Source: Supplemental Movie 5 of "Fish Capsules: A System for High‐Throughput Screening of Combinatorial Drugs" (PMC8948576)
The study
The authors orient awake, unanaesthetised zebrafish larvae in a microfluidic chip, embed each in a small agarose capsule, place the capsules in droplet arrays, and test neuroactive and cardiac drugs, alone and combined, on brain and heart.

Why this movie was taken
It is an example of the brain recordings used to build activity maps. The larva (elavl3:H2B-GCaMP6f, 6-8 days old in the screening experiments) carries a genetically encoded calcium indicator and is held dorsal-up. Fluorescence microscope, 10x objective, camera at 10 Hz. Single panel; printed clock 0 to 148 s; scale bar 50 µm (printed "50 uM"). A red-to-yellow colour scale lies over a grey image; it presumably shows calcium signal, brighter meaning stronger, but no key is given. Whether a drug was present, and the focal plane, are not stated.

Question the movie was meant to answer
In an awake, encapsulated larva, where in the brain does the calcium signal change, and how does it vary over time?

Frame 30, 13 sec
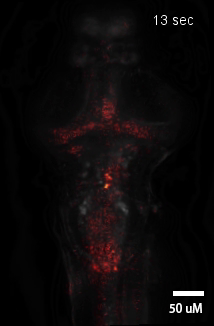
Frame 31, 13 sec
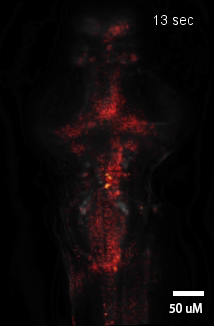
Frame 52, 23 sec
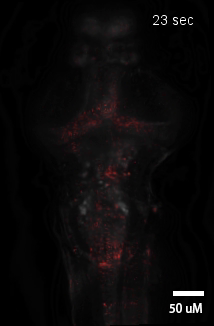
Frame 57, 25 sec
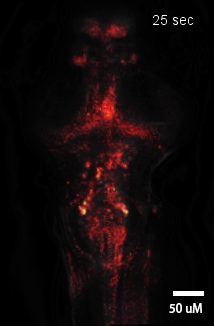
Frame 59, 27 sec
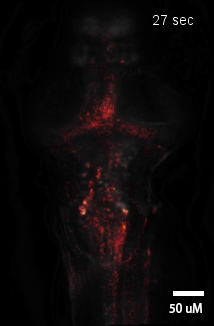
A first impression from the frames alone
Sustained activity may switch sides across successive brain-wide volleys. Seen: compact midline signal persists at about 3-16 s, 33-47 s, 84-102 s and 116-144 s. By position, the first and third periods fall on one side, and the second and fourth on the other. Each sustained period ends close to a shared event (24 s; 48-53 s; 103 s; 145 s), and the next period is on the opposite side. The notes describe alternation over three periods; the early 3-16 s signal seems to add a fourth. Known: larval hindbrain has side-alternating turn-biasing circuits. Inference: a shared event may reset or toggle a few-cell state memory, with silent gaps in between, unlike a simple continuous oscillator. Weak points: assigning the 3-16 s signal to the same cells is tentative, the second switch began near 48 s, before the large 53 s volley, and both groups were active together at 143 s.

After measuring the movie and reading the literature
Two hindbrain sides take turns in zebrafish
In one resting zebrafish larva, a few nerve cells left and right of the hindbrain midline took turns being active over four long bouts, as expected of a well-known left-right circuit; the movie cannot show that brain-wide bursts make them switch, and at least two of the four bouts ended before the burst.

First, what could not be tested: whether volleys cause side switches, which named cells these are, and whether the fish moved its eyes or tail. There is one brain movie, one fish and four volleys.

What is seen: two small groups of spots beside the hindbrain midline take turns. I followed two spots per side. All 4 sustained bouts alternate: right 7-18 s, left 32-49 s, right 80/88-102 s, left 116-144 s. Spots on one side rise together (0.83 and 0.87) and oppose the other side (about -0.3). Exclusivity is borderline once chance is allowed for (p = 0.048-0.089). The reader's doubt about the first bout is mostly removed: its spots sit within about 1.1 px of those in the third bout, while left and right are about 6 px apart. Background registration does not help here, because the grey underlay is essentially a still picture.

The toggle idea is not supported, though not excluded. In its favour, the sustained side changed across 3 of 3 volleys, and bout ends lie near volleys at four of five thresholds (p = 0.016-0.024; 0.061 at the strictest). Against it, 2 of 4 bouts ended before their volley (5.5 and 2-3 s), the left signal had collapsed by 48.1 s although the volley began at 52.3 s, and bout onsets bear no relation to volleys (p = 0.79-0.91), with delays of about 8 to 36 s. The right side also stirs before two volleys, but only one weak spot does so, and I do not count that as a switch. Any alternating circuit would give the same 3 of 3. A build-up to movement is another reading: the right spot climbs in both its bouts (r = 0.88, 0.91), but the left does not (0.36 twice).

The ordinary explanation is strong. Zebrafish larvae have a bilateral circuit in rhombomeres 2-3 in which mostly one side is active at a time. It alternates in agar-held, eye-fixed fish and has silent periods. What does not fit neatly: few cells, no lateral clusters recovered, and an interval of about 84 s against a period near 20 s. Flat gaps look thresholded, so silence is unproven.

The paper neither describes nor plots this. Its maps average change over time, Figure S12 shows only midline hot spots, and a supplementary still catches one bout at 13 s under the wrong caption. What is left as new is a possible link between bout ends and brain-wide events, which needs long raw recordings with movement readout.

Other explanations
1. A volley resets or toggles a few-cell memory (first reader), about 7%. The test it needs, triggering volleys or many spontaneous volleys, cannot be run.
For: sustained side changed across 3 of 3 volleys that have a sustained bout on both sides; ends cluster near volleys (p about 0.02).
Against: 2 of 4 ends precede the volley; delays to the next sustained onset are about 8, 27-36 and 12-14 s; onsets are not volley-locked (p = 0.79-0.91). Any alternating circuit with one volley between bouts gives the same 3 of 3.
Weaker than I first wrote: the right side restarts before 2 volleys (48.6 and 142.9 s), but only in R1, weakly (mean 39 and 42 against 104-121 in bouts), with R2 silent (7 and -2). This is a hint of early hand-over, not a switch, and does not by itself refute the toggle.

2. Build-up to movement, about 25%, compatible with the best explanation.
For: R1 rises in 2 of 2 R bouts (r = 0.88 to a small 14 s event; r = 0.91 over 79-102 s); published pre-saccadic cells lie mostly in rhombomeres 2-6, nearer the midline.
Against: L1 does not ramp in 2 of 2 bouts (r = 0.36, 0.36). The first R bout fades to 18.5 s, 5.5 s before the 24 s volley. Movement not measured.

3. Motion, focus or display artefact causing the alternation, under 5%.
For: drift cannot be tested on the static underlay.
Against: spots stay within about 1.1 px between bouts, while L1 and R1 are about 6 px apart.

4. Drug effect: cannot be tested; drug status not stated.

5. Unrelated cells alternating by chance, about 10%. For: 4 bouts only, borderline p. Against: spots within each side correlate at 0.83-0.87.

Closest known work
Nearest: PMC4841782 (Dunn 2016; opened by passages). Same: bilateral anterior hindbrain clusters beside the midline, mostly one side active at a time, suggested mutual inhibition and motor feedback. Differs: many cells, turn readout, and it verified that fictive swims were not struggles, so brain-wide events with body movement are not covered.

PMC5608914 (Wolf 2017; opened). Same: sustained antiphase activity in agar-held fish. Differs: about 20 s period; slower and irregular here.

PMC10171858 (2023; opened). Same: slow alternation, persistence, inactive state. Differs: switching treated as spontaneous barrier crossing.

PMC8260785 (2021; opened). Same: cells near the midline rising before movement. Differs: eyes measured, shorter rises.

PMC12803470 (2026; opening lines only): three-state model of the same circuit.

Left as new: only a possible timing link between bout ends and brain-wide events, from 4 events. None of six searches returned it; Ahrens 2013 was not opened.

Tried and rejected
Background registration as a drift test: withdrawn, the underlay is static; replaced by overlay centroids. Hand-picked bout ends, p = 0.0055: replaced by automatic ends at five thresholds, p = 0.016-0.061. My claim that the right side was active before the 52 s volley: narrowed to R1 only, weak, R2 silent. Early bout as different cells: not supported for R1/R2, true for a third cell. Lateral partner clusters: looked for, not recovered. Turn direction from motion frames: not attempted, about 0.46 s per frame.

